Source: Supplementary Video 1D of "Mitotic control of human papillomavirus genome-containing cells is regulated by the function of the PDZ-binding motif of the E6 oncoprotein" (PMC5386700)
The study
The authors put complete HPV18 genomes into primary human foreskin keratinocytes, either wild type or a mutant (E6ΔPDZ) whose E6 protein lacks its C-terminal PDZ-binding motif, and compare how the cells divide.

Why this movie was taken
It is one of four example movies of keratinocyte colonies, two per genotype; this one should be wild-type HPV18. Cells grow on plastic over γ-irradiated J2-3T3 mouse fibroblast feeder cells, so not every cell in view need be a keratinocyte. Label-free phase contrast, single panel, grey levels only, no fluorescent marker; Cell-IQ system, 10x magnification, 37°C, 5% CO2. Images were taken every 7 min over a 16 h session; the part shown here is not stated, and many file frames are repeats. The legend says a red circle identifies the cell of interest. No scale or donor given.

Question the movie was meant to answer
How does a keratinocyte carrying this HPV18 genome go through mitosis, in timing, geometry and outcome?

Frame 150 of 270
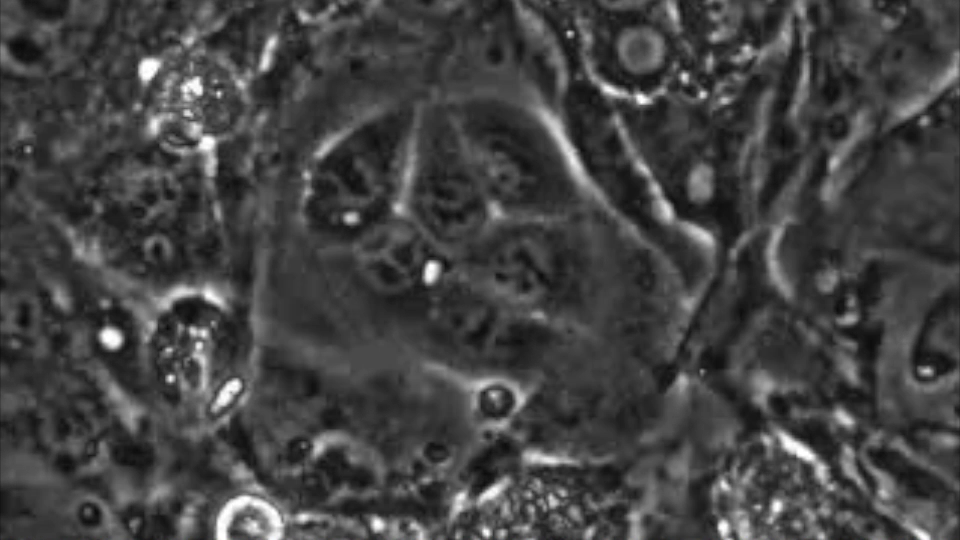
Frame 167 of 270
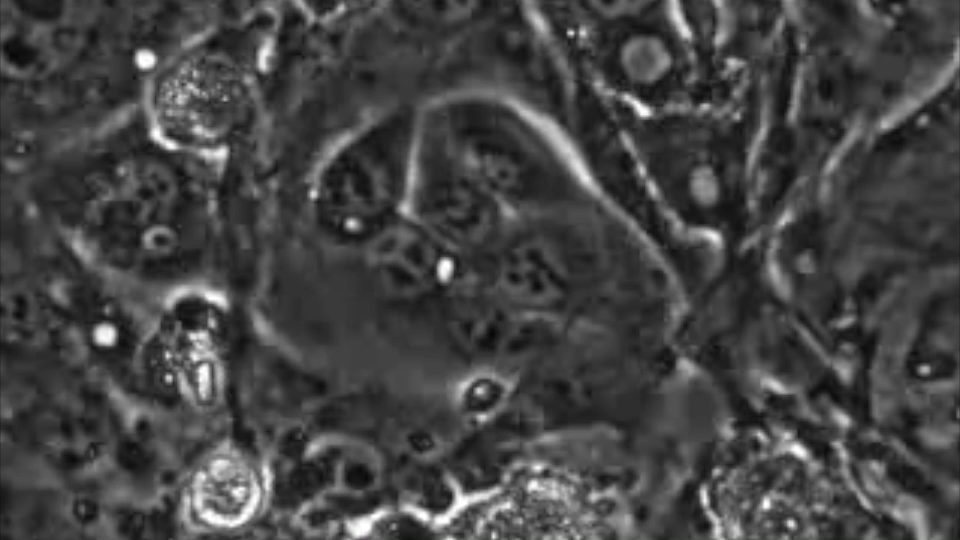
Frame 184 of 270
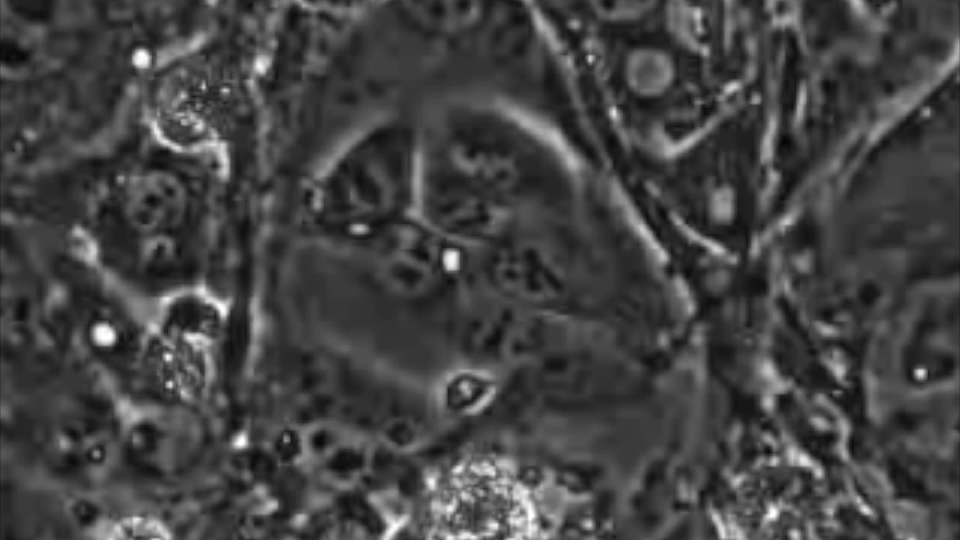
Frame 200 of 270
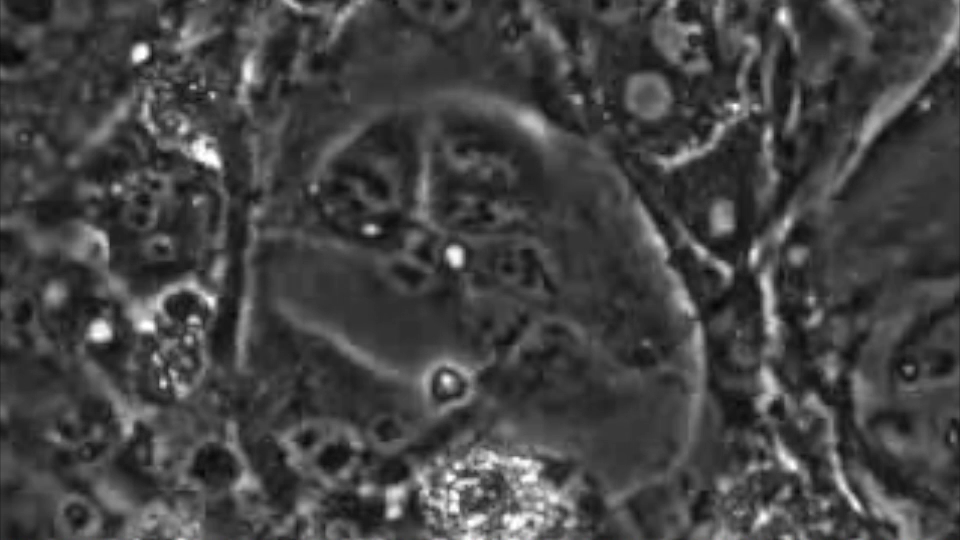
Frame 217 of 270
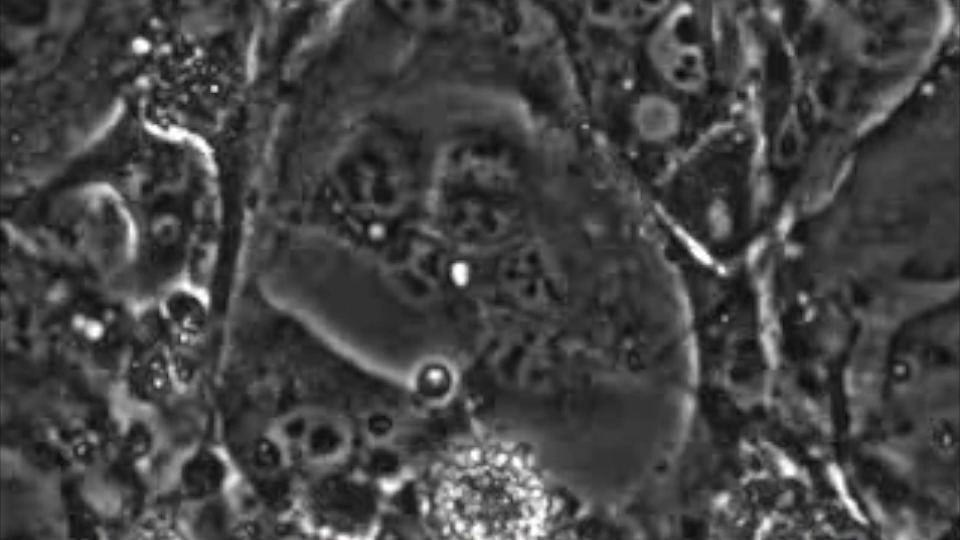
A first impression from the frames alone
A border formed after an apparently normal division is lost, leaving two nuclei in what looks like one cell. Seen: after a complete-looking cleft (59-69), a border and a three-way junction are visible (84-150). They fade (161-176) and cannot be traced from 184. The two nuclei end stacked inside one outline. At 267 the borders around the pair become bright again, towards the older cell and towards the cell below, but no line appears between the nuclei. This return of the other borders acts as an internal control for focus. Established: daughters can stay joined by a midbody bridge long after furrowing, and failure before abscission gives a binucleate cell. Inference: late cleavage regression, or fusion, in a division that would be scored as normal if followed for only an hour. Overlap along a tilted contact remains possible.

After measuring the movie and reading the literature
Two daughter cells may merge after dividing
In one cell that the authors show as a normal division, the visible line between the two daughters fades about an hour and a half after the cell pinched in two and is not seen again, which may be a late failed division or only a border that stopped showing up in these grey-level images.

Whether the two daughters share one cytoplasm cannot be tested in this file: there is no membrane marker, no z-stack and no later exposure. What follows concerns one pair of daughters in one movie.

The circled cell in Video 1D is the paper's example of a normal wild-type HPV18 division. It furrows at about 42 min and forms two daughters with a clear border. The printed stills stop at about 63 min, but the movie continues to about 203 min, in 30 distinct exposures.

The loss of the border is real and measurable. From frame 117 to 167 the best line between the nuclei stands 22-33 grey levels above its flanks, above nearly all random sites in the same images. It falls to 13.9 at frame 175, and in 10 of 10 exposures from frame 192 onward it is 6-10, no better than chance. Meanwhile the pair turns from side by side to stacked and the distance between nuclei halves. By eye, the last exposure shows one wedge-shaped outline around both nuclei.

Two explanations are about equally likely. Late furrow regression would explain the lost line, the close nuclei and the single outline, and the delay of about 85-100 min after furrowing lies within the 0.5-2.5 h reported in human hepatocytes (PMC11090133). The other is that the border is still there but flat or tilted. The strongest evidence for that comes from neighbours. The border between two lower cells that did not divide in view also sinks to chance level over the same period and does not reliably return, and the border below the pair disappears for several exposures and then comes back at 21-29. So an absent line does not by itself mean merged cells. The elder-neighbour border, bright to the eye at the end, is also not recovered by the strict measurement in the last three exposures, although the wider one finds it. That weakens the focus control.

The effect does not repeat: 0 of 3 assessable movies. Borders last in S1A and in two pairs in S1C, one of them measured in 9 of 9 exposures; S1B is obscured. No rate, genotype effect or role of HPV can be inferred.

The paper reports multinucleation at fixed times and fixed-cell spindle defects (Figs 1, 3) and mentions defective cytokinesis in general, but not this late change. Late regression itself is known. What would be new is one example in a keratinocyte division scored as normal. Following the original exposures further, or adding a membrane marker with z-stacks, would settle it.

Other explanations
1. The border persists but does not show (flat, tilted or overlapping contact), about 45%. For: the border tilts as the pair turns and the upper nucleus moves over its former place; the border of the two lower cells drops to chance level over the same period, and the border below the pair is invisible for several exposures and then returns, so lost lines need not mean fusion here. Against: no line in 10 of 10 exposures, including the last, when other borders of the pair look sharp. 2. Fusion after completed abscission, about 4%; not separable from regression here. 3. Focus or compression artefact, about 4%: the elder border stays high through frame 242, but compression is strong. 4. Wrong nucleus followed, about 2%: both nuclei can be followed in every exposure.

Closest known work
PMC11090133 (passages opened): human hepatocytes with normal mitotic timing and complete ingression regress 0.5-2.5 h later and become binucleate. Same: sequence and delay. Different: hepatocyte organoids, membrane and tubulin reporters, n = 11-18 events, no HPV. Left as new here: only a possible single example in a wild-type HPV18 keratinocyte scored normal. PMC5386700 (opened): multinucleate HPV18 keratinocytes, no late border loss. PMC5192180 (abstract opening only): abscission-checkpoint failure gives a binucleate outcome. The E6/E7 multinucleation papers cited by the source (refs 34, 35, 39) were not opened; my searches found no live HPV keratinocyte case.

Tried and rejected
Loss of focus as the whole explanation (elder border high through frame 242, lower border returns). Repeated frames as the cause (30 exposures separated). A returning sister line at frame 267 (wide window picked up nuclear texture). Closeness of nuclei as proof of merging (probable sisters in S1C are also close, with a line between them). The first reader's internal focus control is only partly valid: one non-sister border also fades and does not reliably return, and the strict window does not recover the elder border in the last exposures.

